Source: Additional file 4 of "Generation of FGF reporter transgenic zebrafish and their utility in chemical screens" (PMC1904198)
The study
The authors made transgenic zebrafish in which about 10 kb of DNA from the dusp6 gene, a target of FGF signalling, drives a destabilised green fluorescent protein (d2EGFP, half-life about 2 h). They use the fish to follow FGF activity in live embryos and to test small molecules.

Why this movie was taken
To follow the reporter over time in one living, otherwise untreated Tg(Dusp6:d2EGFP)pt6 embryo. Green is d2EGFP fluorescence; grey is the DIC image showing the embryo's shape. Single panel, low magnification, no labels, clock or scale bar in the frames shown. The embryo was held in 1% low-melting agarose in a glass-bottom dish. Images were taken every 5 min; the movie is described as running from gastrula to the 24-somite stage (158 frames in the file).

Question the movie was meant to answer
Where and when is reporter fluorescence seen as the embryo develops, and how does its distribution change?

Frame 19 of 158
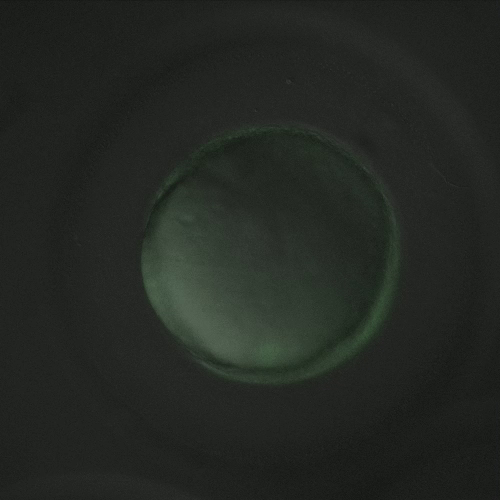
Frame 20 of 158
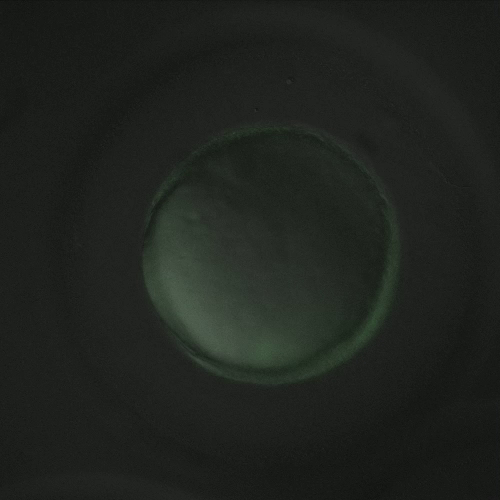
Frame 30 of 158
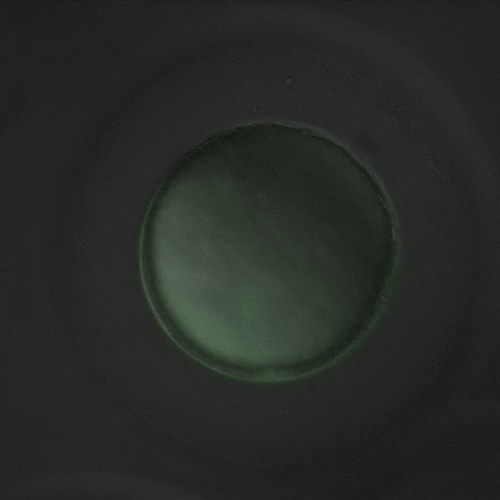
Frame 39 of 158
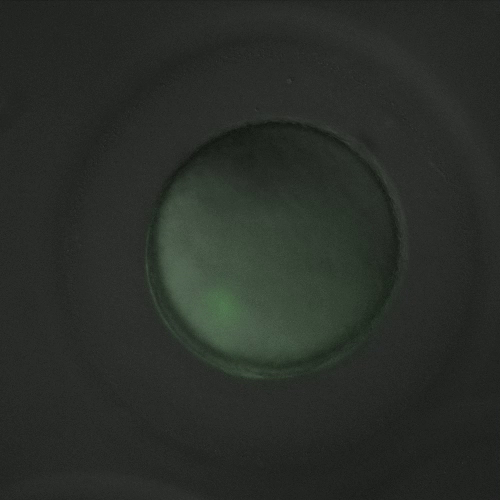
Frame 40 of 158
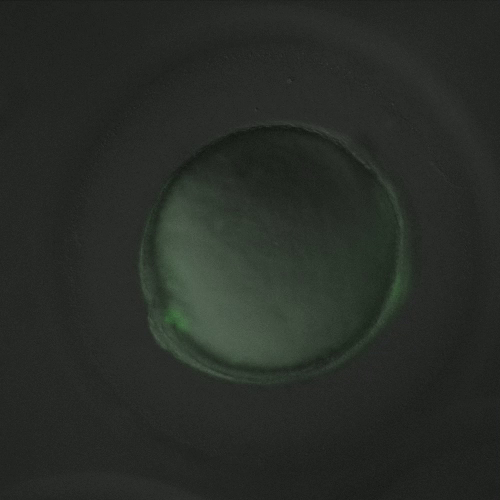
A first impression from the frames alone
One compact FGF-responsive group can be followed from the dorsal margin to the Kupffer's vesicle ring. Frames show a local reporter patch at the dorsal edge (18-20). It rides the closing margin (23-30), brightens in place (32-39), appears compact under the tailbud (40-45) and becomes a ring with a dim centre (59-63). Dorsal forerunner cells are known to make this vesicle, and FGF is known to support its cilia. Brightening after closure, when inherited d2EGFP (half-life about 2 h) should fade, suggests response continues after the cells leave the margin. That is inference, because packing and better focus also raise brightness. The roll at 39-40 is the weakest link in the lineage.

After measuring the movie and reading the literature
Known forerunner cells become the Kupffer's vesicle ring
In one fish embryo a green FGF-reporter patch can be followed from the edge of the spreading embryo to the small hollow organ under the tail that sets left and right, as the paper itself reports; its sudden brightening when the embryo rolls is mostly focus, and whether the cells keep responding afterwards is suggested but not proven.

Dorsal forerunner cells travel with the dorsal margin of the zebrafish gastrula and later build Kupffer's vesicle, the organ that sets left and right. The first reader saw one green patch follow that route and asked whether FGF response continues after the cells leave the margin. The tests that would prove this, a lineage marker, a timed receptor block and signal per cell, cannot be done on these movies.

The route is seen in full in one of three embryos. Additional file 3 is the green channel of the same embryo, offset by 17 frames, so the patch could be fitted without the grey image. It leaves the lower dorsal edge at frame 18, stops over the yolk near frame 31, is carried to the edge by a roll at 39-40 and lies under the tailbud by frame 45. By frames 60-63 its centre reads 157 between walls of about 180-206; there is no dip at frame 49. The patch already moves the right way at frame 39, and no similarly bright patch is in view. The two other embryos each show part: coalescence in Additional file 1, the roll and a persisting patch in Additional file 2.

The brightness argument is weaker. The rise before the roll is 1.3 to 1.4 fold in fixed apertures but five fold in fitted volume, so its size is uncertain. The jump at 39-40 is focus: peak height doubles as width shrinks, and the second embryo's peak doubles then falls to a third.

After the roll, apertures hold or rise slightly over 95 minutes, where decay at a two-hour half-life alone would leave 0.58. Fitted volumes disagree: from frames 38-39 or 48-50 they fall as fast as or faster than decay. The second embryo falls fast during its roll, then slowly. The first loses its compact signal altogether, perhaps by defocus. Continued production is therefore favoured, about 60%, but its cause is untested; late-maturing protein or lasting mRNA could contribute.

None of the main finding is new. The paper states that forerunner cells and Kupffer's vesicle receive FGF signals from coalescence to the 20-somite stage and that its movies show the migration. Figure 2 labels patch and ring, and Figure 3A shows a bright spot at the gastrula margin. A later dusp6 membrane reporter labels the same cells, and a sox17-based method traces them to single vesicle cells. FGF's role in the vesicle is established.

What remains is a caution: sharp brightening here marks a roll into focus.

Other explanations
1. Focus or orientation alone explains the brightening. For: the 39-40 step, narrowing width, aperture-dependent size of the step, and S2's rise and fall. Against: slow rise in frames 27-36 at roughly constant blur. For the 39-40 jump 95%; for the earlier rise about 40%, since the patch also turns face-on.
2. Packing of already labelled cells. For: S1 coalescence with rising core and integrated signal. Against: packing does not raise total signal unless cells gather into the window. Contributes, about 60%.
3. Two different structures joined by the roll. For: 5 min gap, no marker, and S1's patch spreads after closure. Against: smooth direction of travel, one comparably bright compact patch in view, partial repeat in S2. About 6%.
4. Passive inheritance of d2EGFP (maturing protein, stable mRNA). For: Gaussian volumes from two starting points, S1, and early S2 all fall as fast as or faster than decay. Against: fixed apertures in the main embryo and S2 after its roll. About 35%.
5. Display rescaling or splice. Main has brightness steps at frames 19-20; S3 corner background is constant. Unlikely, about 5%, though linearity is unknown and some pixels clip late on.

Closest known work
PMC1904198 (source, passages and Figs 2-3 opened): nearest. Same line, same claim, same movies; it lacks only an intensity trace and a separation of focus from signal.
PMC6319891 (passages opened): Tg(dusp6:memGFP) labels forerunner cells at 80% epiboly and the rosette at tailbud stage; a sox17-based Cre method follows precursors to single Kupffer's vesicle cells. Covers the fate the finding asks to test.
PMC6337290 (passages opened): ERK biosensor high at the margin through gastrulation and into the tailbud, about 5 h. Same idea, but margin/tailbud and not forerunner cells.
PMC3128613 (passages opened): Fgf8, Fgf8/Fgf24, Fgfr1 and Fgfr2c knockdowns shorten vesicle cilia. Function, not reporter timing.
PMC12148018 (passages opened): FGF inhibition blocks lumen formation and lowers mitosis. Function, not reporter timing.
Matsui et al. 2011 (Canopy1, FGF feedback in progenitor clustering): title seen only as a reference, not opened.
Left as new: only the rough rate comparison against half-life, which is mixed.

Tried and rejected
Automatic tracking on S3 locked onto the embryo rim twice; replaced by hand-seeded fits. S3 as a replicate: rejected, same embryo at a 17-frame offset. A circular core-versus-ring test at the fitted centre did not show the hollow because the fit sat on the wall; a vertical profile did. Brightening at 39-40 as biological signal: rejected. My first estimate that signal persistence shows continued production (75%) was lowered to 60% because it depends on the starting frame and method and S1 goes against it.

